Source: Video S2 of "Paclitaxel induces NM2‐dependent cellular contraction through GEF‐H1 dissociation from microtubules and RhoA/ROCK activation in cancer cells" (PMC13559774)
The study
The authors treat cultured cancer cells with drugs that act on microtubules and ask how these affect the actomyosin contractile machinery. One protein of interest is GEF-H1, an activator of the small GTPase RhoA that can bind microtubules.

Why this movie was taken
It belongs to a set of live recordings comparing vehicle, vinblastine, paclitaxel and tubacin; this is the vinblastine one (500 nM). Human U2OS osteosarcoma cells carry wild-type mCherry-α-tubulin (magenta, microtubules) and GFP-GEF-H1 (green); overlap looks pale or white. Cells were spread on fibronectin and imaged live by TIRF, which shows only a layer about 100 nm deep next to the coverslip. Single panel, two-colour overlay. The methods state one image every 30 s, with imaging continuing about two hours after the drug; the series includes time before treatment, but the frame of drug addition is not marked in the frames shown. No clock or scale bar is visible in them.

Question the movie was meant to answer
Do the distributions of tubulin and GEF-H1 change after vinblastine is added, and if so, how and how soon?

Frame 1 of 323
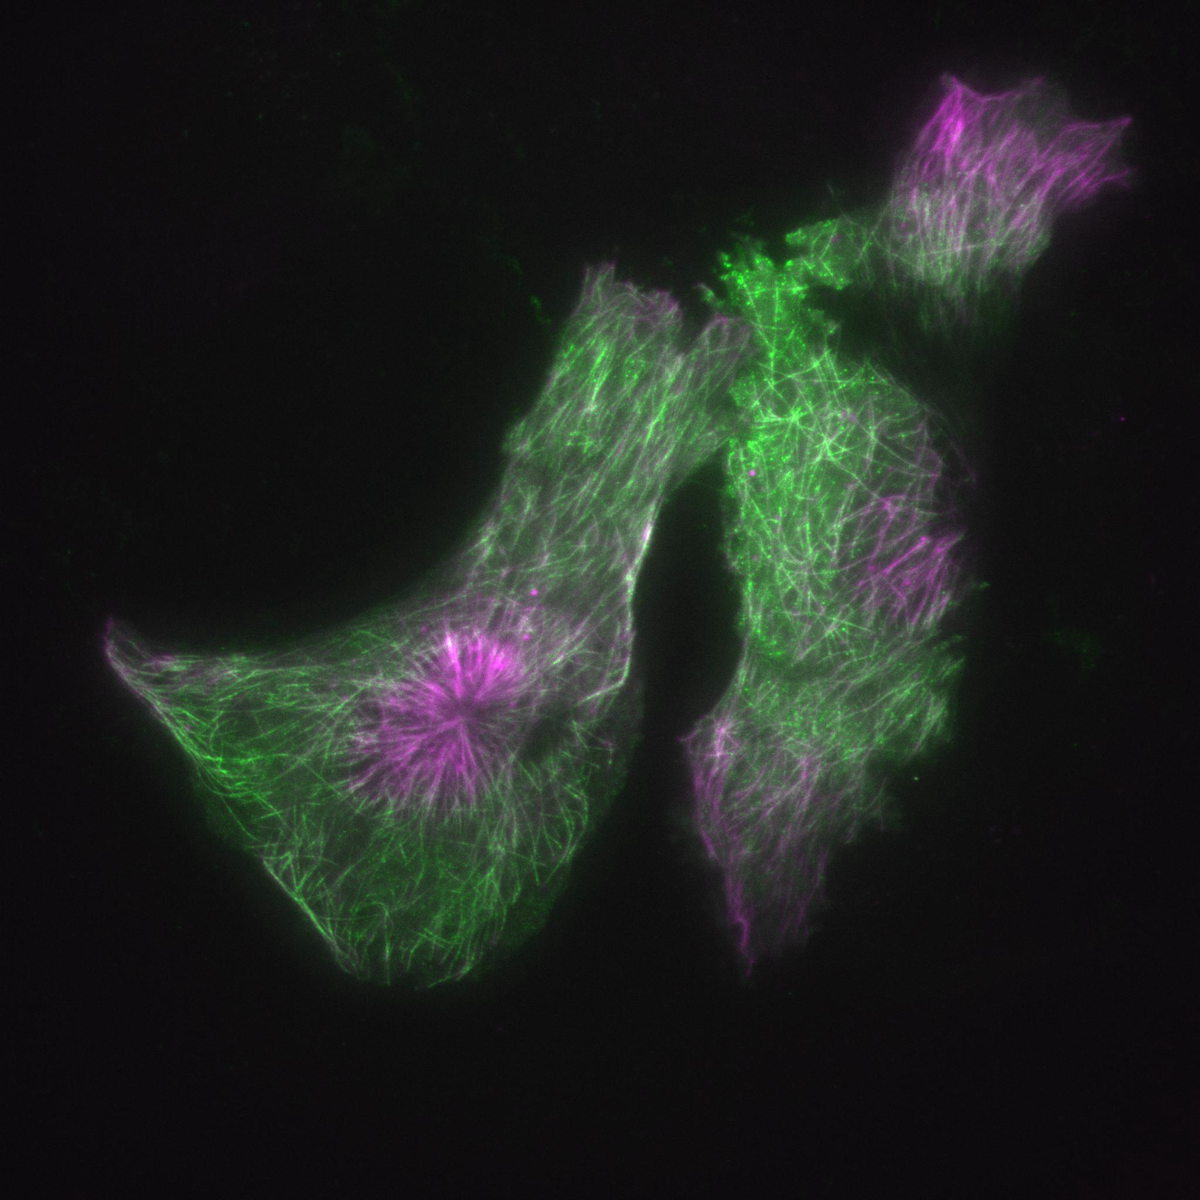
These U2OS cells are still untreated: their microtubule networks are intact, with GEF-H1 bound along much of them. Microtubules are αβ-tubulin polymers that constantly exchange subunits with a soluble pool. In other work, microtubule-bound GEF-H1 is held largely inactive; once released, it loads RhoA with GTP, and RhoA acts through ROCK to raise myosin II contractility. Vinblastine binds between tubulin dimers and at sufficient dose dismantles the polymer, so the experiment asks whether GEF-H1 loses its scaffold, where it goes and how fast.

Long tubulin filaments run along the arms of the spread cells and crisscross their broader regions, and GEF-H1 decorates many of them as continuous lines. The decoration is uneven: a radial array in the left cell, perhaps centred on the centrosome, and the edge of the upper right cell are rich in tubulin but carry relatively little GEF-H1, whereas the central cell also holds GEF-H1 in puncta and in a ragged protrusion crossed by a few decorated filaments. Expression differences between cells may contribute, but contrasts within one cell suggest that binding differs among microtubules. Only polymer near the basal membrane is visible, and RhoA activity is not reported.

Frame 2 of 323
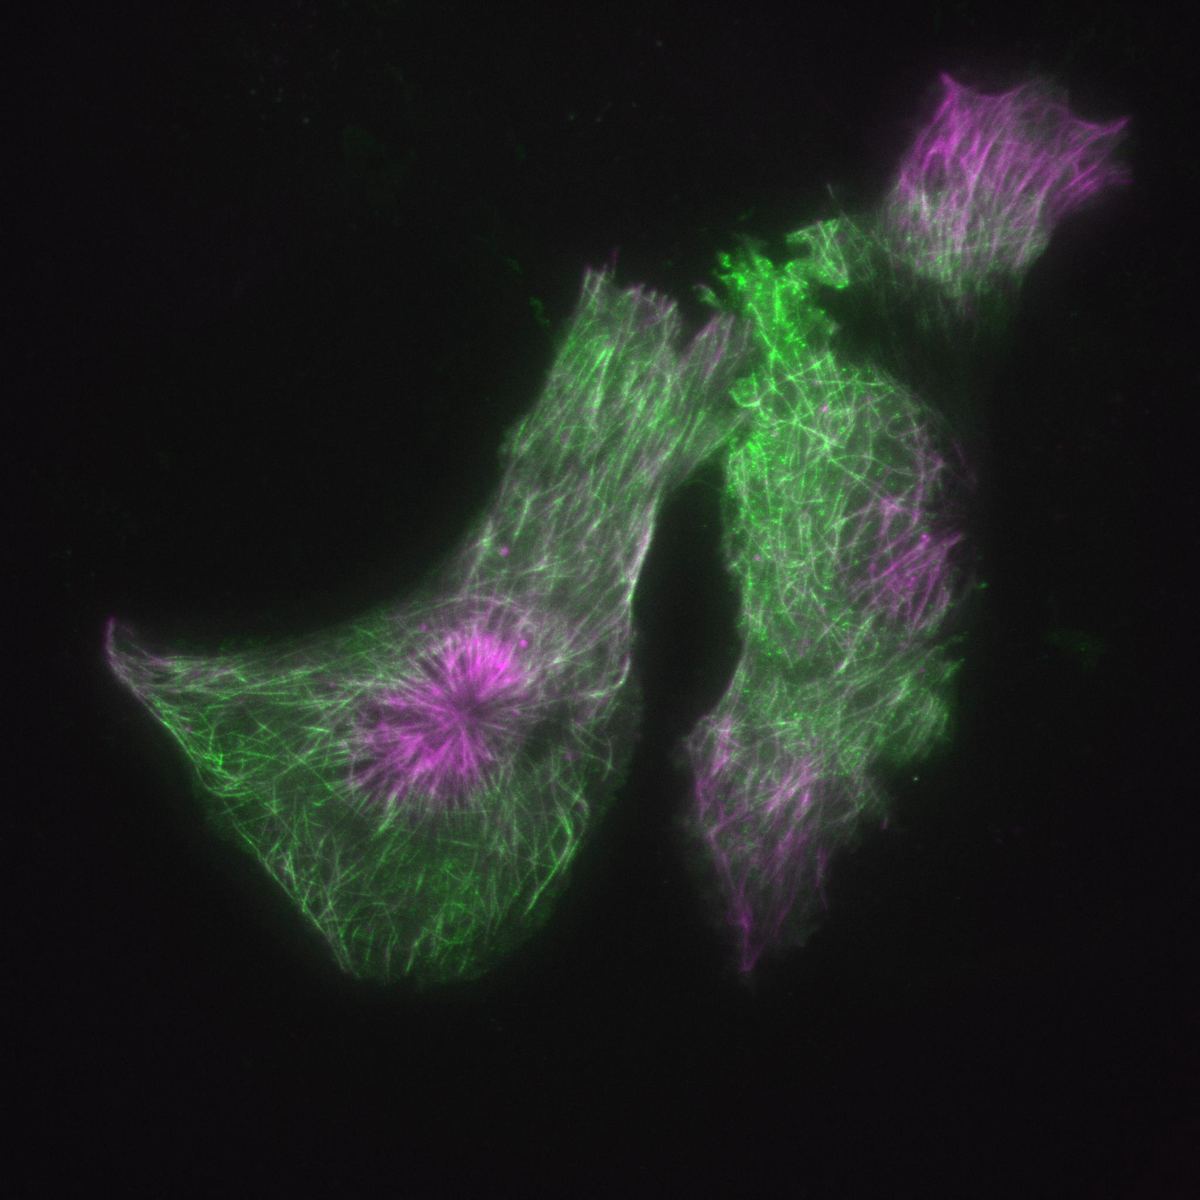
The microtubule networks are still intact and turning over, with no sign of disassembly, so these cells still look untreated. Over roughly 30 s, individual filaments in the left cell's arm and across the central cell have changed course or been replaced, while the overall layout, including the left cell's radial array, persists. Growth and shortening probably combine with sliding and bending here, and some filaments may simply enter or leave the thin layer near the coverslip.

GEF-H1 still lies along the rearranged filaments, which suggests that it binds new polymer quickly or moves with existing polymer; two frames cannot separate these. In the central cell, decorated filaments are clear in the flap beside the ragged protrusion, and GEF-H1 puncta look less prominent. The cell outlines barely move, giving no sign of a contractile response.

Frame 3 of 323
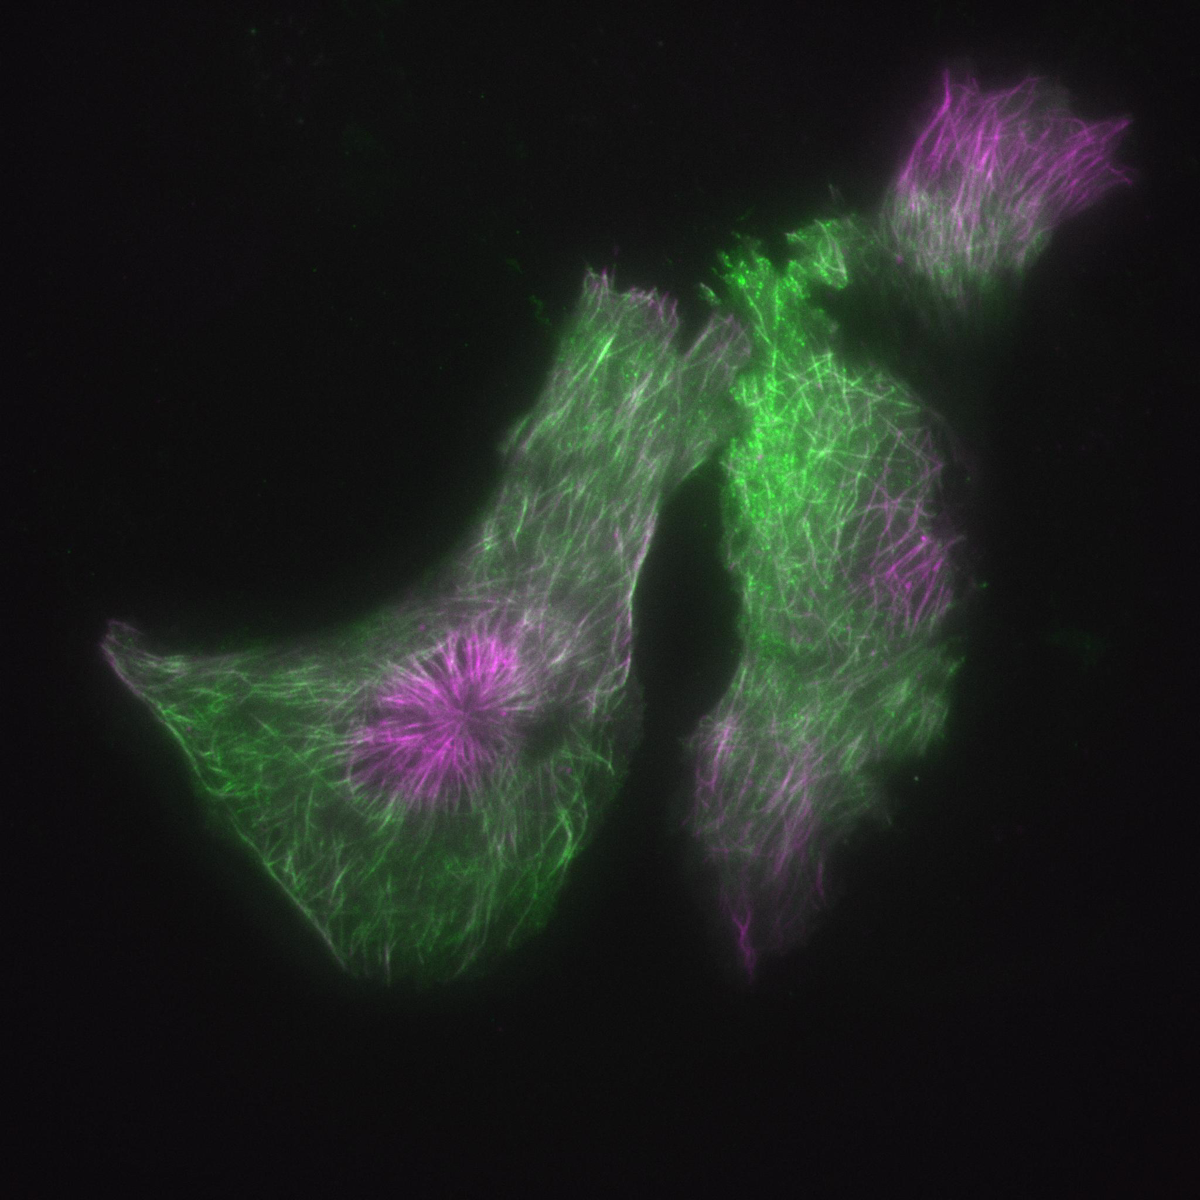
The microtubules are still polymerised and remodelling, and nothing here needs an early drug effect. Filaments look hazier and more broken in the left cell's arm and in the lower tip of the central cell, but all three cells lose sharpness together while total tubulin signal hardly changes, so a small focus change explains this better than a loosening network. The left cell's radial array and the upper right cell's filament-rich edge persist, which also argues against disassembly.

GEF-H1 still follows many filaments. Its signal has strengthened by roughly 10% in the central cell just below the ragged protrusion, where short lines and puncta are densely packed. Tubulin does not rise in the same place and the rest of that cell does not brighten, so local GEF-H1 recruitment to the basal cortex is more likely than the membrane settling closer to the glass. It does not demonstrate release from microtubules. The cell outlines hardly change, so contraction is not evident.

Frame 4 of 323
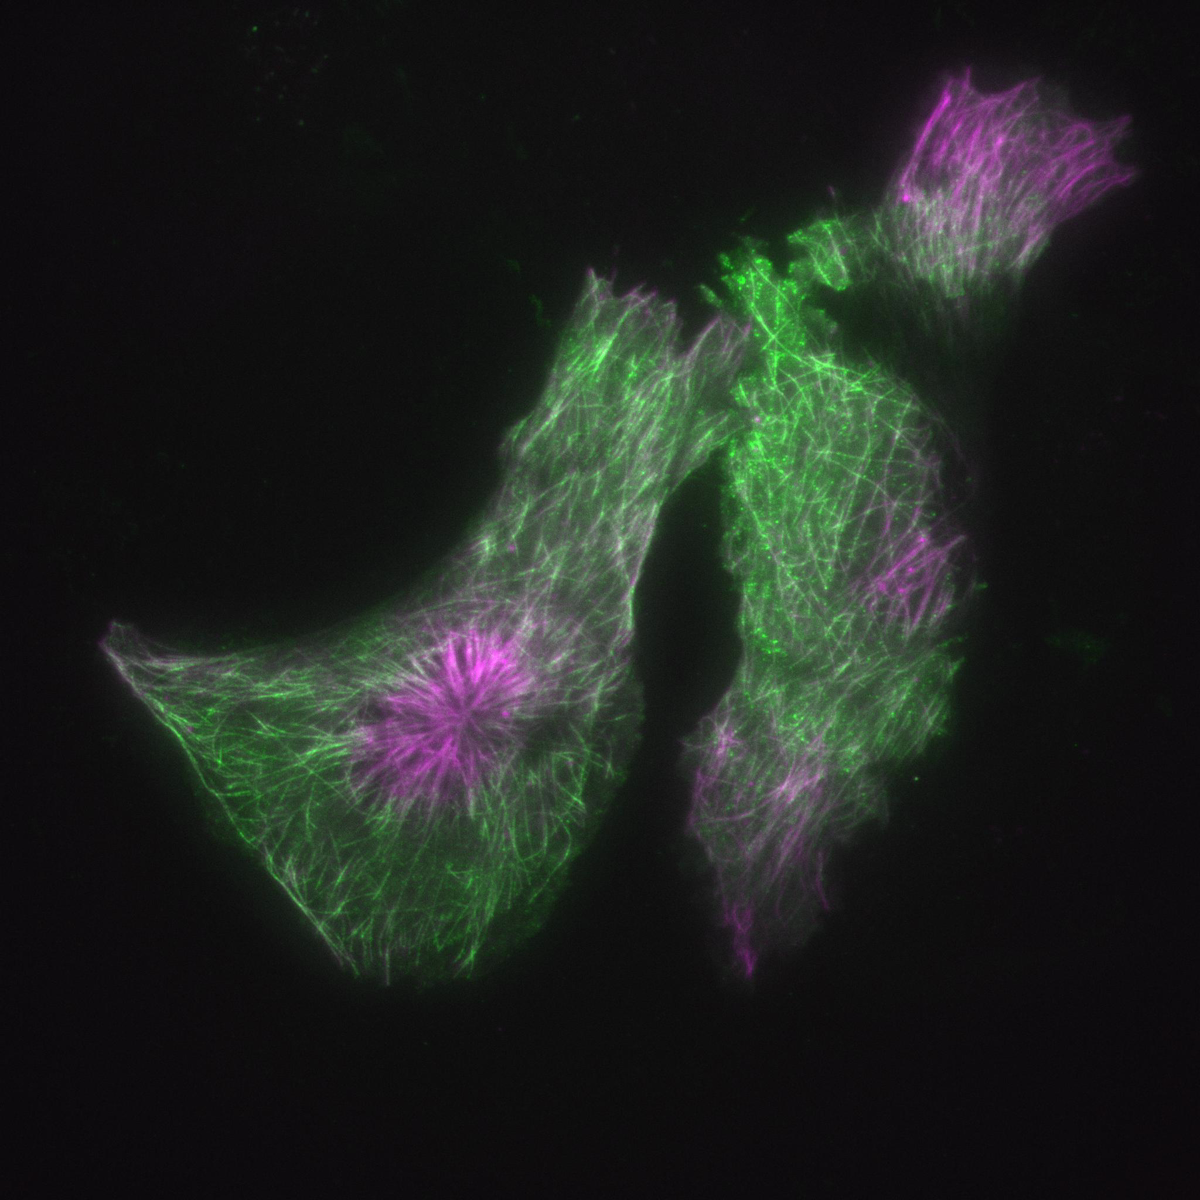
The microtubule networks remain polymerised and turning over, and the filaments are sharp again. Long filaments run through the left cell's arm, and several cross the central cell from its body into the neck of the ragged protrusion. Vinblastine at a disassembling dose should not allow this, so normal turnover is what we are seeing. The left cell's radial array also persists.

GEF-H1 still decorates these filaments. The dense GEF-H1 patch in the central cell has faded back within about 30 s into separate lines and discrete puncta, many near the edge facing the left cell, while tubulin there stayed level; GEF-H1 recruitment at that site was therefore brief. The puncta could be GEF-H1 at membrane-associated sites or on short microtubule pieces; the overlay cannot distinguish these. With the scaffold intact and the cell outlines nearly unchanged, neither wholesale GEF-H1 release nor contraction is evident.

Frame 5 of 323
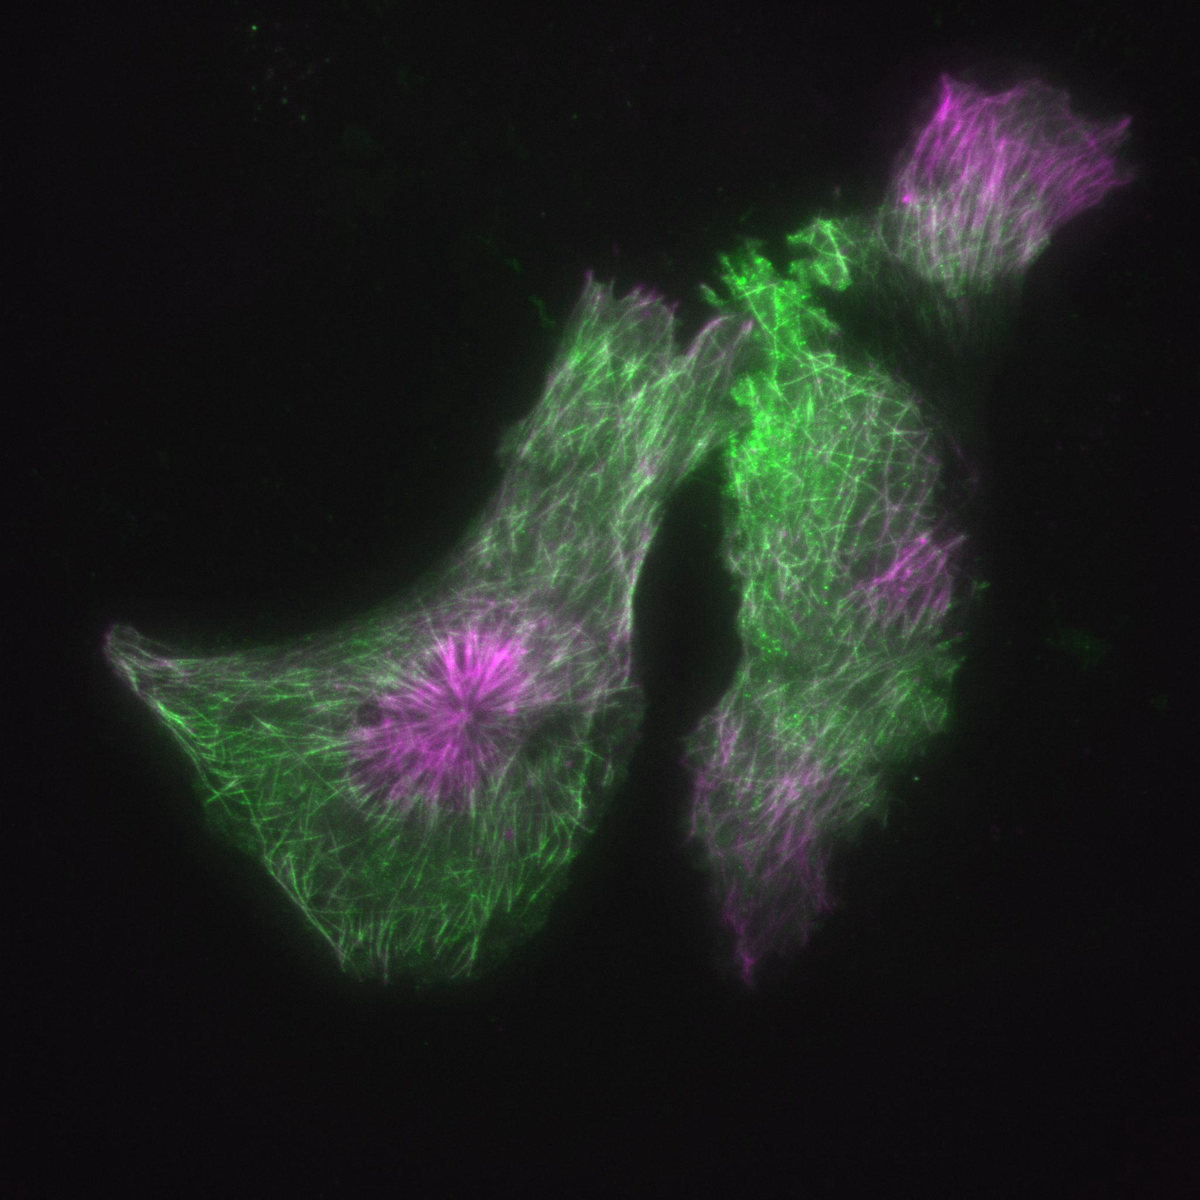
The microtubule networks are still intact and turning over, with no sign of vinblastine-driven disassembly. In the left cell's arm and the right side of the central cell, individual filaments have shifted or been replaced while GEF-H1 still lines them. The left cell's radial array and the upper right cell's filament-rich edge persist.

In the central cell, the dense GEF-H1 patch facing the left cell has returned, and many puncta there have merged into a near-continuous signal with short filaments. It was dense two frames ago and resolved in the last, so this is a fluctuation rather than progressive release or recruitment. Filaments elsewhere in the same cell remain sharp and tubulin inside the patch does not brighten, so neither focus nor the membrane nearing the glass explains it well. Transient local GEF-H1 recruitment is more likely, perhaps a weak, local version of cortical Rho activity. The cell outlines barely move, so contraction is not evident.

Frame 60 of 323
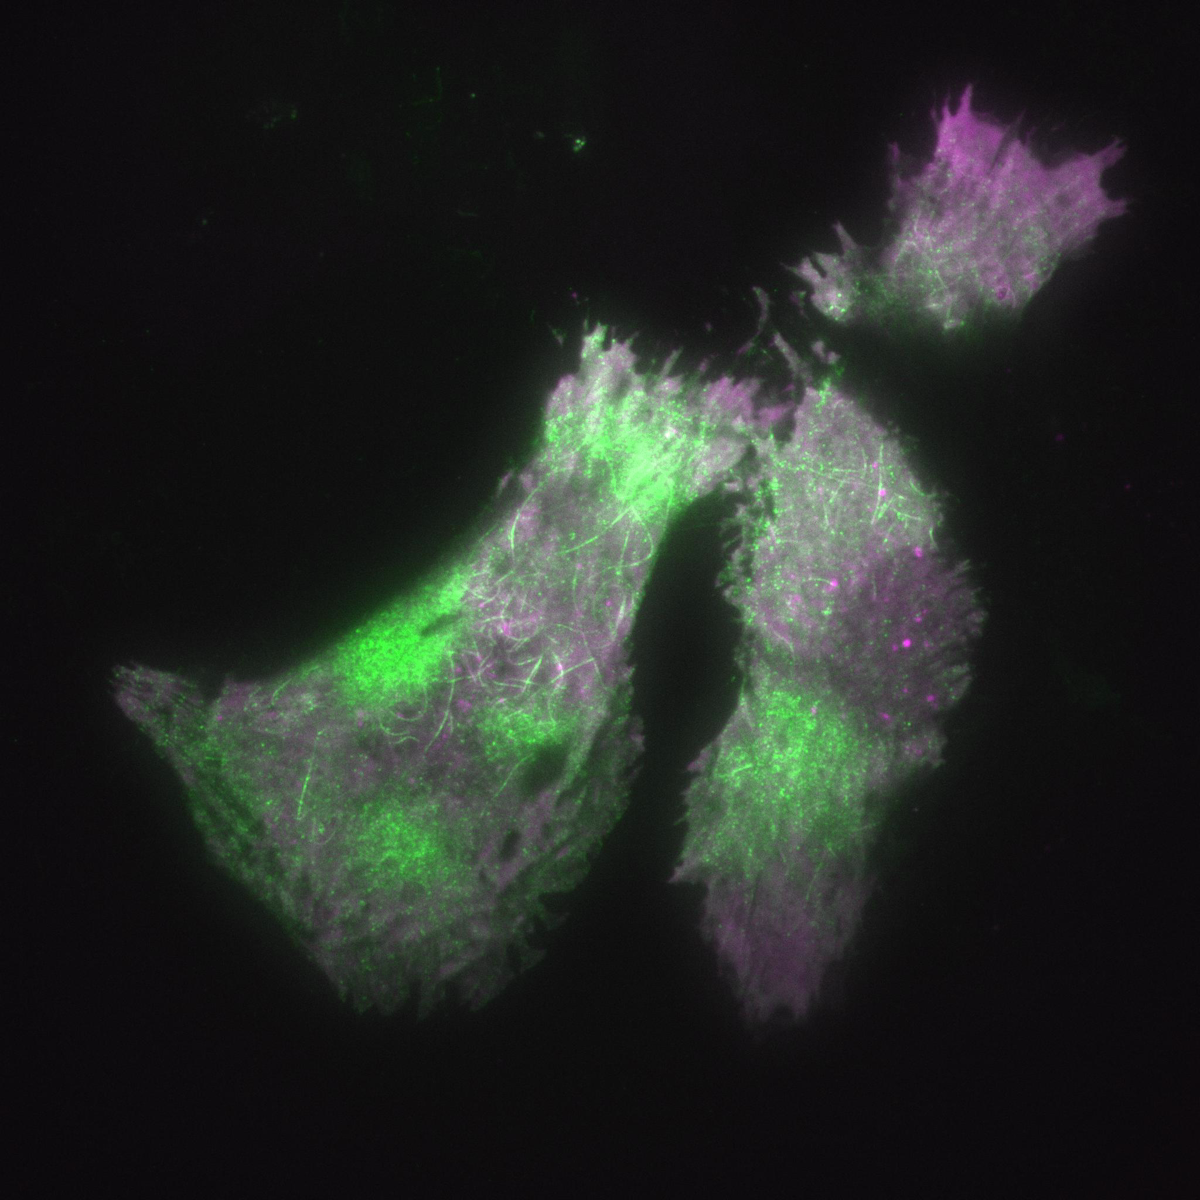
Vinblastine has acted: most microtubules near the basal membrane are gone about 15 min after the movie's own drug mark (frame 30), and GEF-H1 has lost most of its scaffold. The filament pattern and cell edges jump at the next frame, so recording probably paused for the addition and delays are minima. Filament coverage then halves within about 2 min and falls to a quarter to a third by 5 min in most regions; the left cell's radial array frays into a tangle. Tubulin becomes mostly diffuse, and surviving curled filaments still carry GEF-H1. Tubulin spots in the central cell may be aggregates.

Freed GEF-H1 gathers in broad cortical patches, first in the left cell's body about 1 min after the mark, then in its arm by 5-7 min. In that arm they sweep from the tip to the waist in about 1 min and return every 2.5-3 min. Tubulin barely brightens with them, so membrane movement is an unlikely cause. In nocodazole-treated U2OS cells, released GEF-H1 drives similar Rho pulses with delayed myosin inhibition (PMC7710677), probably the mechanism here.

Across the jump the left cell's arm and the central cell's protrusion, already slowly shrinking, retract; the arm then partly re-extends. Spiky edges and fragments fit raised contractility, though neither RhoA nor myosin is labelled.

